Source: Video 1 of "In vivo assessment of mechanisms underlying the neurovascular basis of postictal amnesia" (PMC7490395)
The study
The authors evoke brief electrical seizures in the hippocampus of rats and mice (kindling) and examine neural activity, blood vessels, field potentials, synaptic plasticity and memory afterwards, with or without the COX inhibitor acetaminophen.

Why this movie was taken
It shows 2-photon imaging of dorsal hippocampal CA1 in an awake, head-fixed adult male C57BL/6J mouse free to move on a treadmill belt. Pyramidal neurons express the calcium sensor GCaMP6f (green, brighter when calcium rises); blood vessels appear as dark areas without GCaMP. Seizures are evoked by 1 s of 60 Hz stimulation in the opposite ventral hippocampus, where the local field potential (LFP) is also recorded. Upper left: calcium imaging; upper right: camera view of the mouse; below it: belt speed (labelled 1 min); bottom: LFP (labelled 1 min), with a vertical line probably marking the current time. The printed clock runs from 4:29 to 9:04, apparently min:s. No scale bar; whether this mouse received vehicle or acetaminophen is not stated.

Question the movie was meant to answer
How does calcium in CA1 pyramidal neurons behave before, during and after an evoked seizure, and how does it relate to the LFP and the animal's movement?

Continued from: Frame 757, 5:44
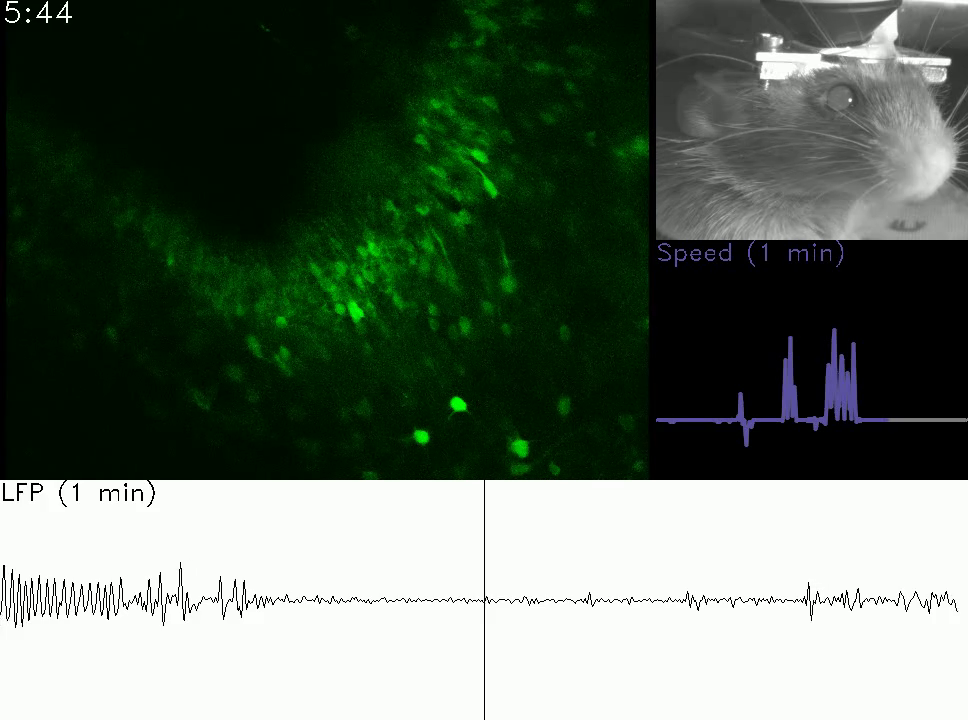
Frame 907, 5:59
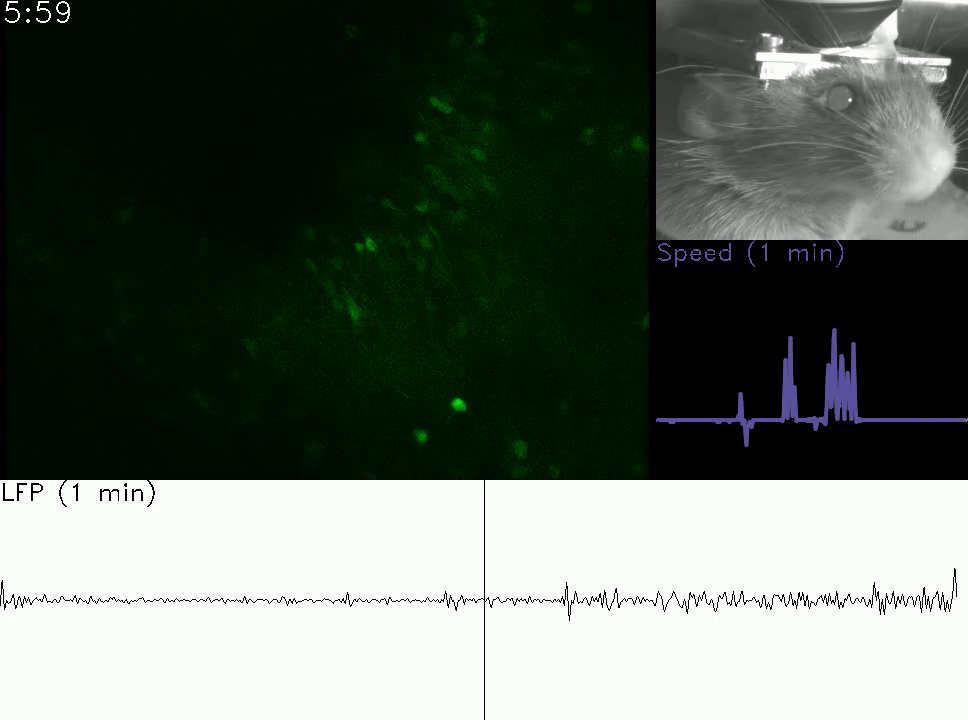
CA1 is now leaving its long high-calcium state: the pyramidal cell bodies lose most of their GCaMP6f signal, about 30–40 s after the wave. The fall is ordered and not simply exponential, and its order is the reverse of the wave's. The arm reached last releases first, at half by about 5:49; the middle holds its plateau until about 5:50 and is half down by 5:53–5:54; the upper stretch, reached first, follows at about 5:55–5:56. High calcium therefore lasts about 29 s in the arm and 37 s in the upper layer. A plateau followed by release fits neurons repolarizing once pumps have restored their ion gradients, as after spreading depolarization in other work, though local firing that stops would look similar. Recovery may depend on how severely each part was hit, or on local energy and oxygen supply.

All three outlying cells dim too, at their own pace, and one stays bright. Reduced light transmission or a depth shift should dim everything together, so the staggered release argues against either as the main cause.

The ventral LFP stays nearly flat apart from small deflections, with larger irregular activity plotted from about 5 s ahead. The mouse sits still, so locomotion explains neither change.

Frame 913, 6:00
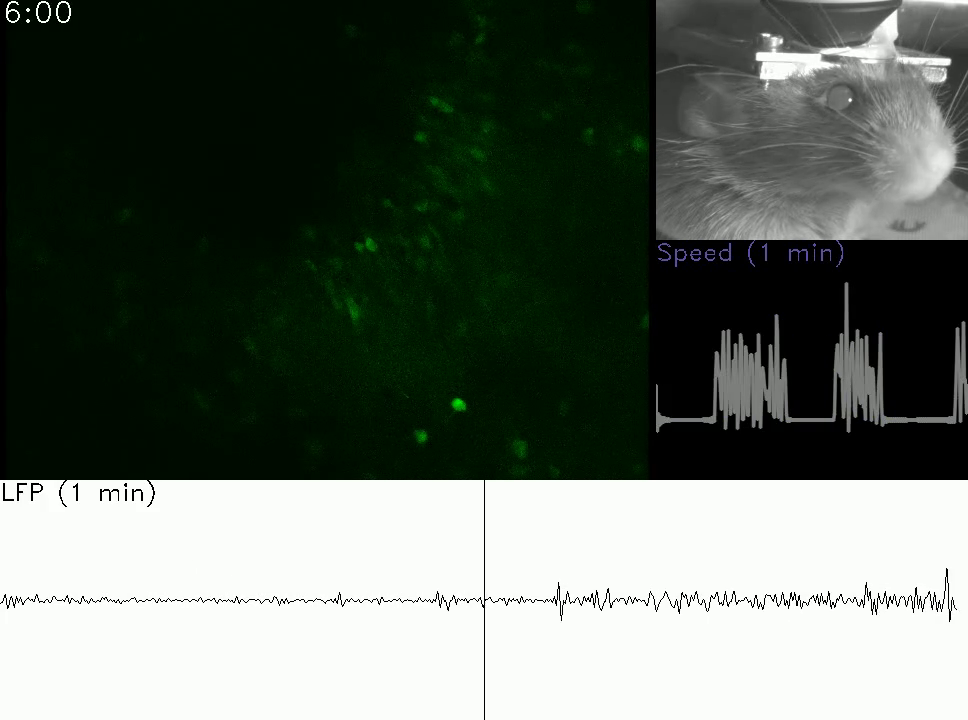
CA1 is in the last part of its ordered calcium release. In about half a second little changes to the eye, but the parts of the layer are at different stages: the arm and the middle stretch have already reached or passed below their pre-seizure GCaMP6f level, while the upper somata, released last, are still slightly above theirs and sinking. The same few cells stay bright, the one intense outlying cell holds most of its signal, and no new population event begins. The release that began at the far arm is therefore nearly, but not quite, complete.

The mouse remains still. The busy speed trace is the next minute's record, plotted ahead, and does not show a sudden run. It forecasts long running bouts from about 6:11 to 6:25 and 6:34 to 6:44, much longer than the brief movements seen after the seizure. The ventral LFP is still nearly flat, with larger irregular activity plotted from about 6:05, before the first bout. Ventral activity therefore probably starts to recover before locomotion. The coming runs will offer a better test of whether CA1 neurons can respond to movement than the short bursts at 5:33–5:39 did, although the short pre-seizure baseline still limits that comparison.

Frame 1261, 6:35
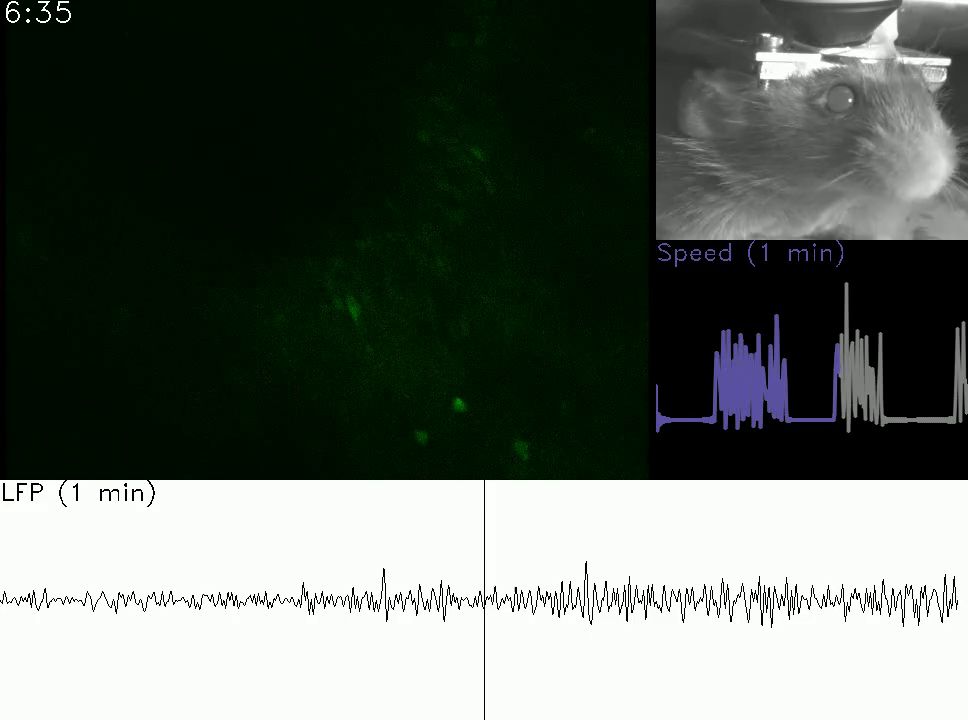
CA1 drops into a quiet state, below its own pre-seizure calcium signal, while the opposite ventral hippocampus begins to recover. By 6:06 the last bright pyramidal somata dim clearly further, and by about 6:12 the layer is a faint band at roughly half its pre-seizure GCaMP6f brightness. The intense outlying cell weakens more gradually. The same cells remain recognizable in place, so a large focus change is unlikely, though reduced light transmission, bleaching or a small depth shift could still lower the baseline.

The single-cell flashes that marked resting CA1 before the stimulus are also missing. From 6:13 to 6:35 no clear brief flash appears, whereas about a dozen came in the half minute before stimulation. The mouse runs from about 6:11 to 6:25, yet neither a layer-wide rise nor individual responses follow. This fits postictal suppression of CA1 firing better than the earlier brief movements could.

Ventral LFP activity returns near 6:05, before running, and grows from about 6:23, persisting through the rest that follows. Locomotion alone therefore does not explain it; recovering synaptic drive probably does. Ventral recovery thus precedes visible CA1 recovery as a second run begins.

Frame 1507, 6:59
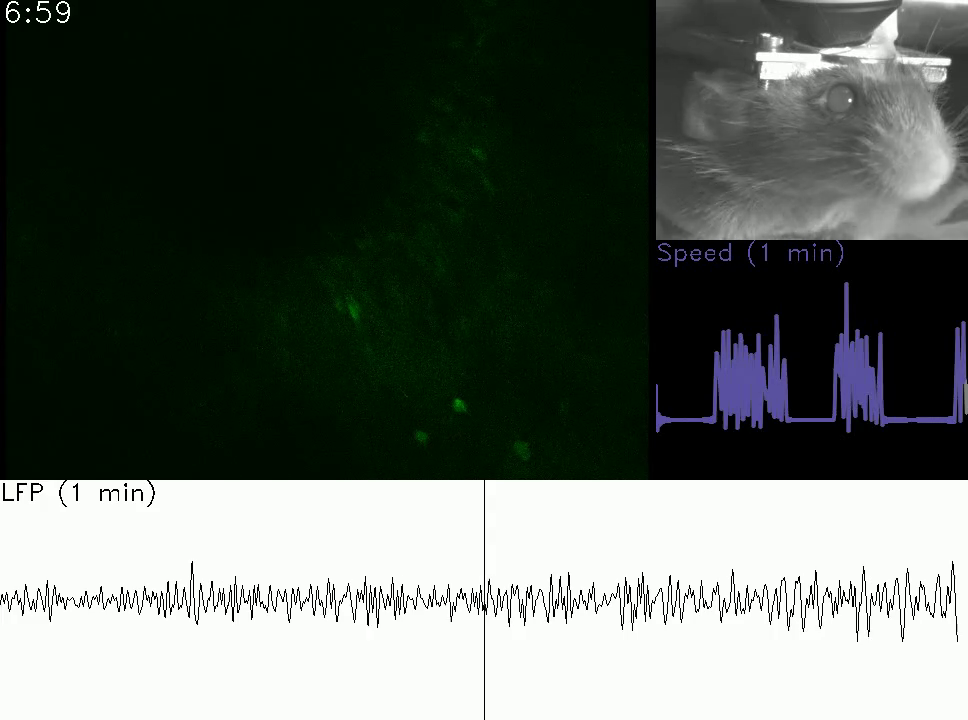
CA1 remains in its quiet, low-calcium state, now about 100 s after the calcium wave, while the opposite ventral hippocampus keeps regaining activity. The mouse runs until about 6:43, rests, then starts another bout near 6:57, yet the pyramidal layer stays a faint band at about half its pre-seizure brightness, with the same few cells and three outliers standing out. Neither a layer-wide GCaMP6f rise nor clear flashes of single layer cells appear. Healthy CA1 recruits only a small subset of cells during running, so the missing layer-wide rise alone would mean little; the missing single-cell flashes, which were frequent even at rest before the stimulus, are stronger evidence for postictal suppression, perhaps through lasting inhibition or reduced excitability.

The ventral LFP keeps its irregular activity through both running and rest, and larger, slower waves are plotted over the next 30 s. Its recovery is therefore not simply tied to locomotion; returning synchronous synaptic input is a likely source, without yet showing seizure rhythm.

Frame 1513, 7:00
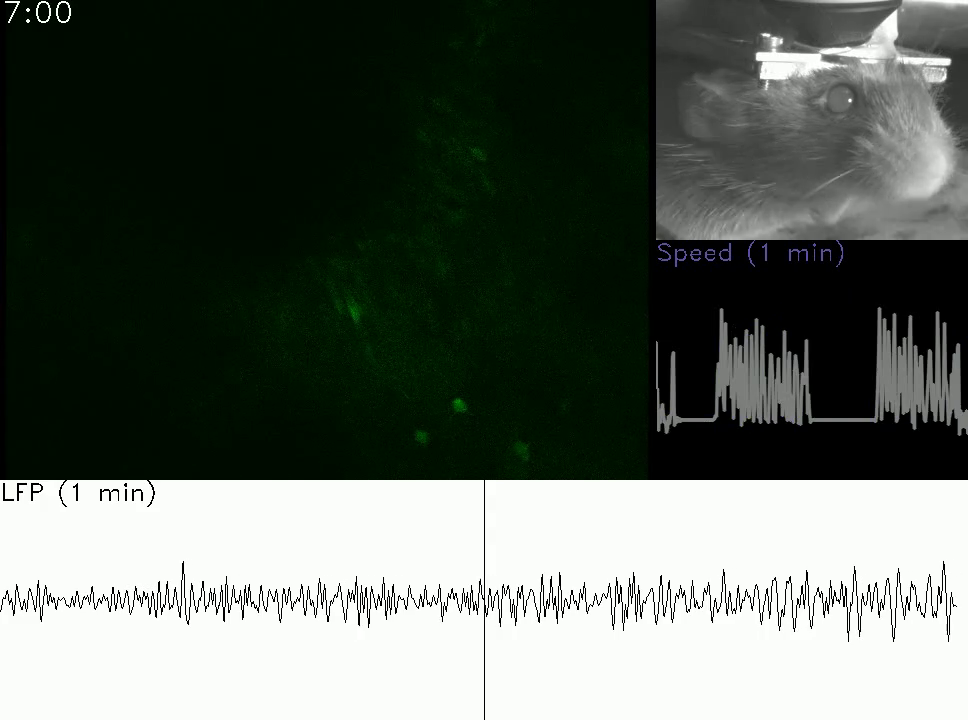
CA1 stays in its quiet, low-calcium state. Over about half a second, the pyramidal layer remains a faint band and the same few somata and three outlying cells hold their GCaMP6f signal. One bright soma in the layer looks slightly more drawn out, but no more than running-related tissue motion could produce, so this is not evidence of renewed firing.

The mouse is in a brief bout, with its face and whiskers shifting. The speed record has rolled over to the next minute: it plots this bout ending by about 7:04, then longer runs from about 7:11 to 7:30 and from 7:42 to nearly 8:00.

This timing tempers my last note: the larger, slower ventral LFP waves plotted from about 7:15 to 7:29 fall within the next run, so locomotor drive or a movement artifact may contribute to them alongside recovering synaptic input. Whether they persist through the following rest will help separate these.

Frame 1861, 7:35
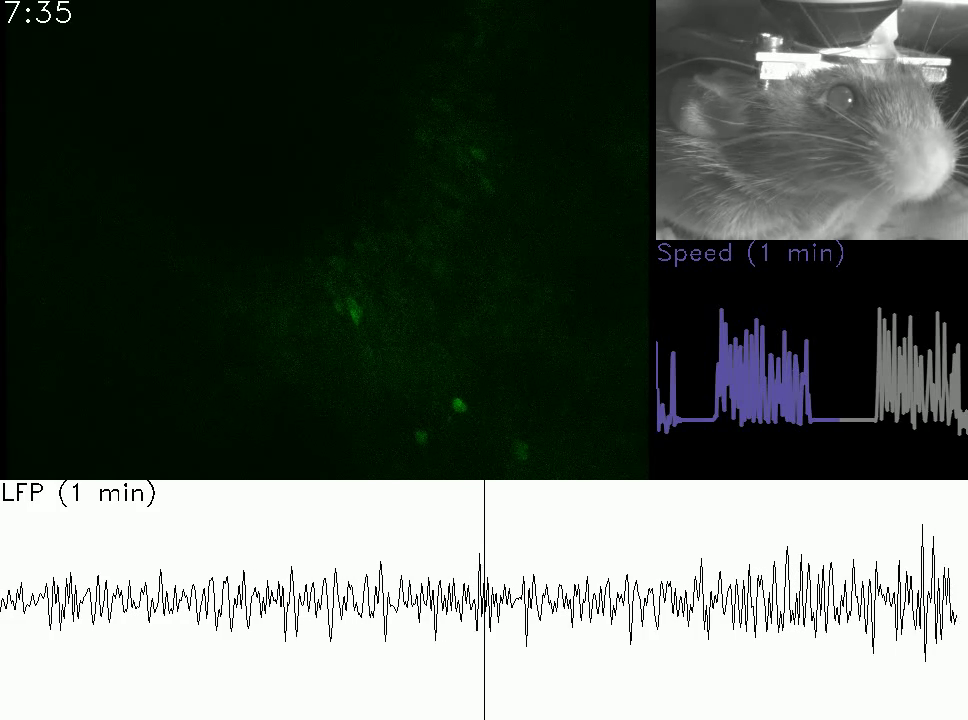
CA1 stays quiet and low in calcium, more than two minutes after the wave, while the opposite ventral hippocampus keeps regaining activity. The mouse runs from about 7:11 to 7:30, a third long bout, and the pyramidal layer again shows no layer-wide GCaMP6f rise. At rest by 7:35, a few layer somata look more compact and distinct; a small depth change or less tissue motion explains this as well as new calcium entry. The three outlying cells persist.

The rest gives a partial answer on the ventral LFP. Its larger, slower waves become less sustained once running stops, but irregular activity continues, with prominent deflections near 7:35 and 7:37. Running-related input or movement probably boosts the waves, while recovering synaptic activity sustains the background. Still larger waves are plotted from about 7:48, inside the next run. Ventral recovery thus continues without CA1 recovery: apart from small flickers in the already bright layer soma, no cell flashes as several did within half a minute at rest before the seizure, so sparse firing too appears suppressed. Weak or single-spike activity could still go unseen.

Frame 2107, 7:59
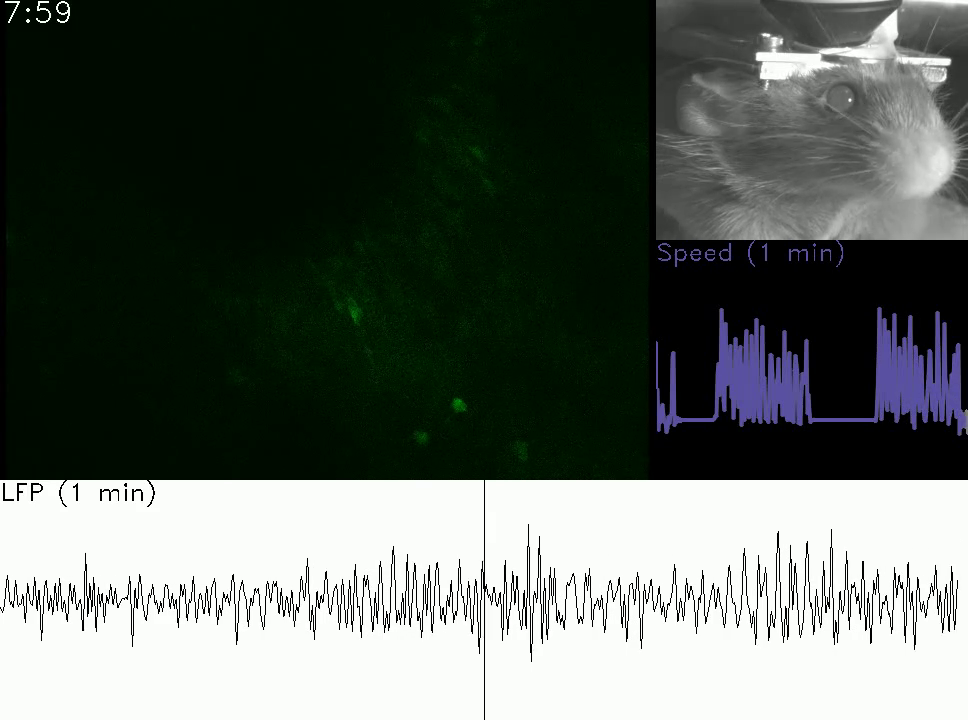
CA1 stays in its low-calcium state, with at most a hint of activity in individual cells, while the opposite ventral hippocampus produces stronger waves. The mouse rests until about 7:42 and then runs through 7:59, its fourth long bout, and again the pyramidal layer shows no layer-wide GCaMP6f rise. By 7:55 a few faint somata appear in the flank beside the layer, and one is still discernible at 7:59. They could be sparse, recovering cells, but running can also shift the tissue slightly in depth. The layer's brightest soma and the three outlying cells persist.

The ventral LFP remains modest through the rest and enlarges only from about 7:48, some 6 s into the run. A movement artifact should begin with the run, so this lag favours a gradual build-up of synchronous synaptic input, perhaps helped by locomotion-related arousal. The largest deflections are plotted near 8:02, and another strong group from about 8:14 to 8:25. Whether the mouse is running then will test that link.

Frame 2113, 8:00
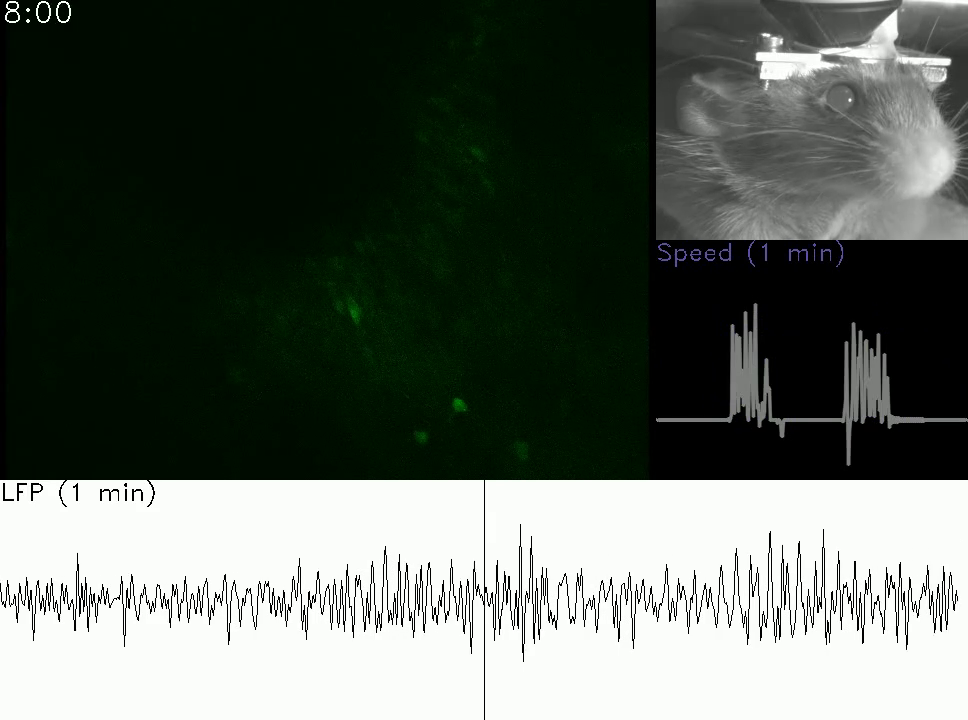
CA1 shows no new population event over this half second. The pyramidal layer is at most marginally clearer and the same bright somata and three outlying cells persist, so the slight gain is better explained by tissue settling as the run ends than by calcium entry.

The speed record, now rolled over to the next minute, makes the coming comparison between ventral activity and movement more specific. It plots stillness from about 8:00 to 8:14, then shorter bouts from roughly 8:14 to 8:22 and 8:37 to 8:45. The largest ventral LFP deflections, near 8:02–8:03, therefore fall just after running stops, which argues against belt movement as their direct cause; lingering arousal or recovering synchronous synaptic input is more likely. The later strong group, largest from about 8:16 to 8:23, instead overlaps a run and starts slightly after it. Locomotion probably promotes these waves without being required for them.

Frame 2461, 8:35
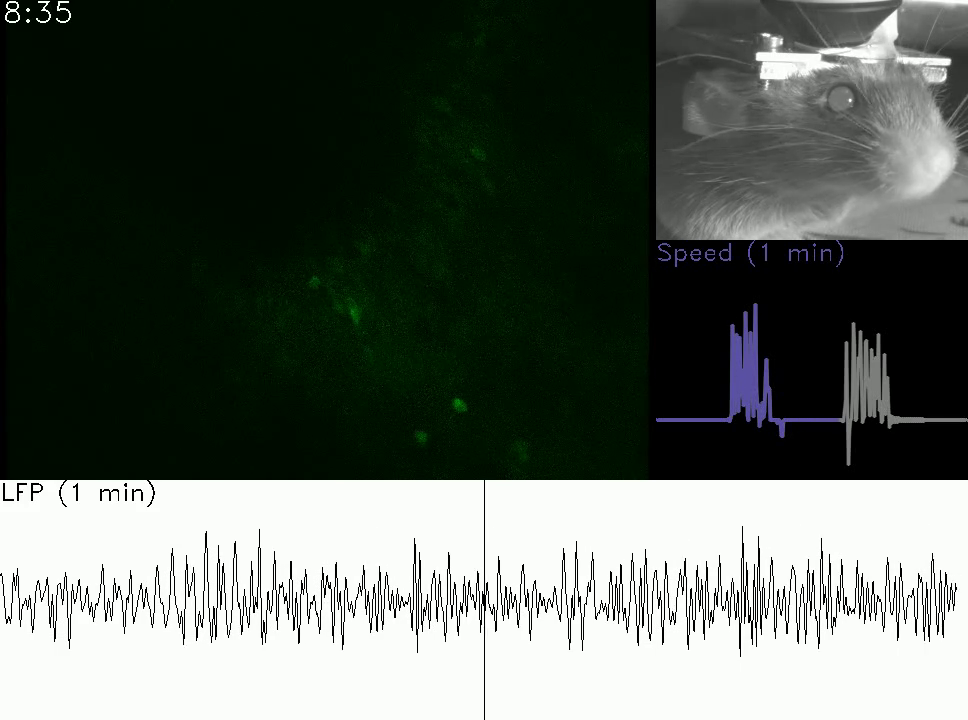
CA1 shows its clearest cell-by-cell activity since the seizure, about three minutes after the wave. Through the rest to 8:14 the pyramidal layer stays faint and no cell flashes, but within a second or two of the run's start separate cells begin to light up in turn: one in the flank near 8:15, several along the middle of the layer and beside it near 8:16, and others between 8:17 and 8:22. Most glow for only one to a few seconds. One layer cell glows brightest near 8:19 and remains detectable at 8:35; a flank cell peaks near 8:24, after the run has ended, and is gone by 8:29.

Such staggered flashes, while the three outlying cells hold steady, fit returning sparse firing, with calcium entering during spike bursts and then being cleared. A depth shift would reveal cells together and hold them, so it explains this poorly. Resting GCaMP6f brightness stays at about half its pre-seizure level, so firing returns without restoring the dim baseline.

The ventral LFP strengthens during this run, but prominent deflections recur near 8:31 at rest, supporting locomotion as a promoter rather than a requirement. The next bout, plotted from about 8:37, will test whether these CA1 cells respond again.

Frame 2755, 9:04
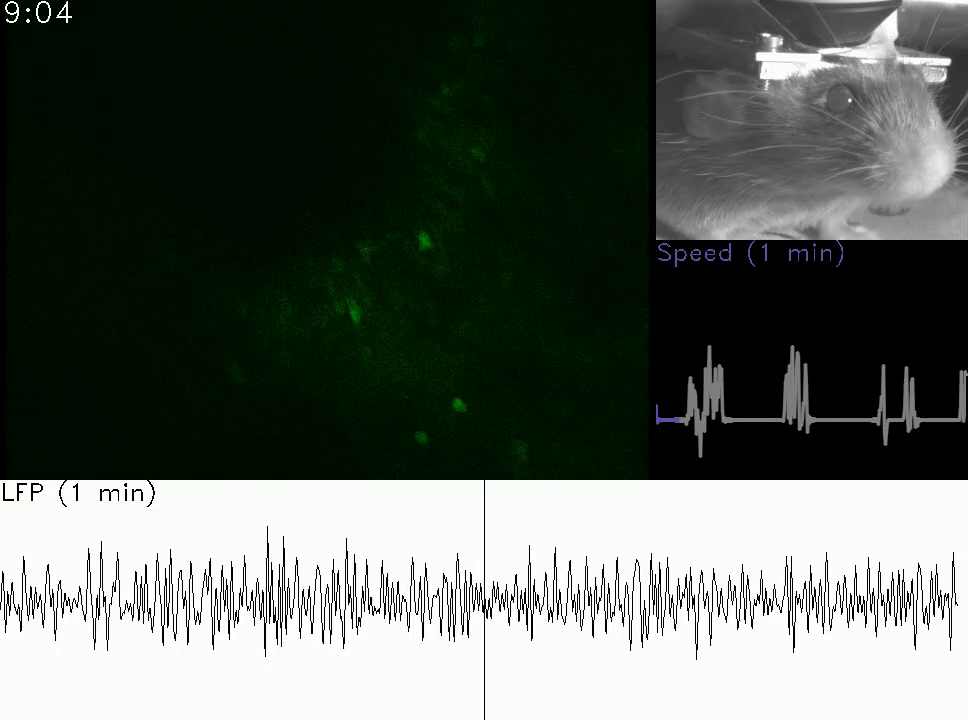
CA1 answers the next run: sparse, changing firing has returned about three and a half minutes after the wave. By 8:40, several separate somata in the middle of the layer are bright, one with a calcium-filled process. By 8:45 many of these fade while others farther along the layer light up, and a cell beside the three outliers appears, then is gone by 8:49. The outliers hold steady, so depth change alone explains this poorly. Spike bursts with calcium entry, probably under locomotion-related drive, fit better.

At rest, a thin process, probably a dendrite, glows at 8:49 and fades by 8:54. A soma near it then brightens and persists to 9:04; a focal shift could contribute.

The ventral LFP peaks near 8:51, about 6 s after running stops, so locomotion again is not required. Without a comparable pre-seizure run, the return of individual responses does not establish full recovery, and calcium alone cannot show whether synapses or memory have recovered.

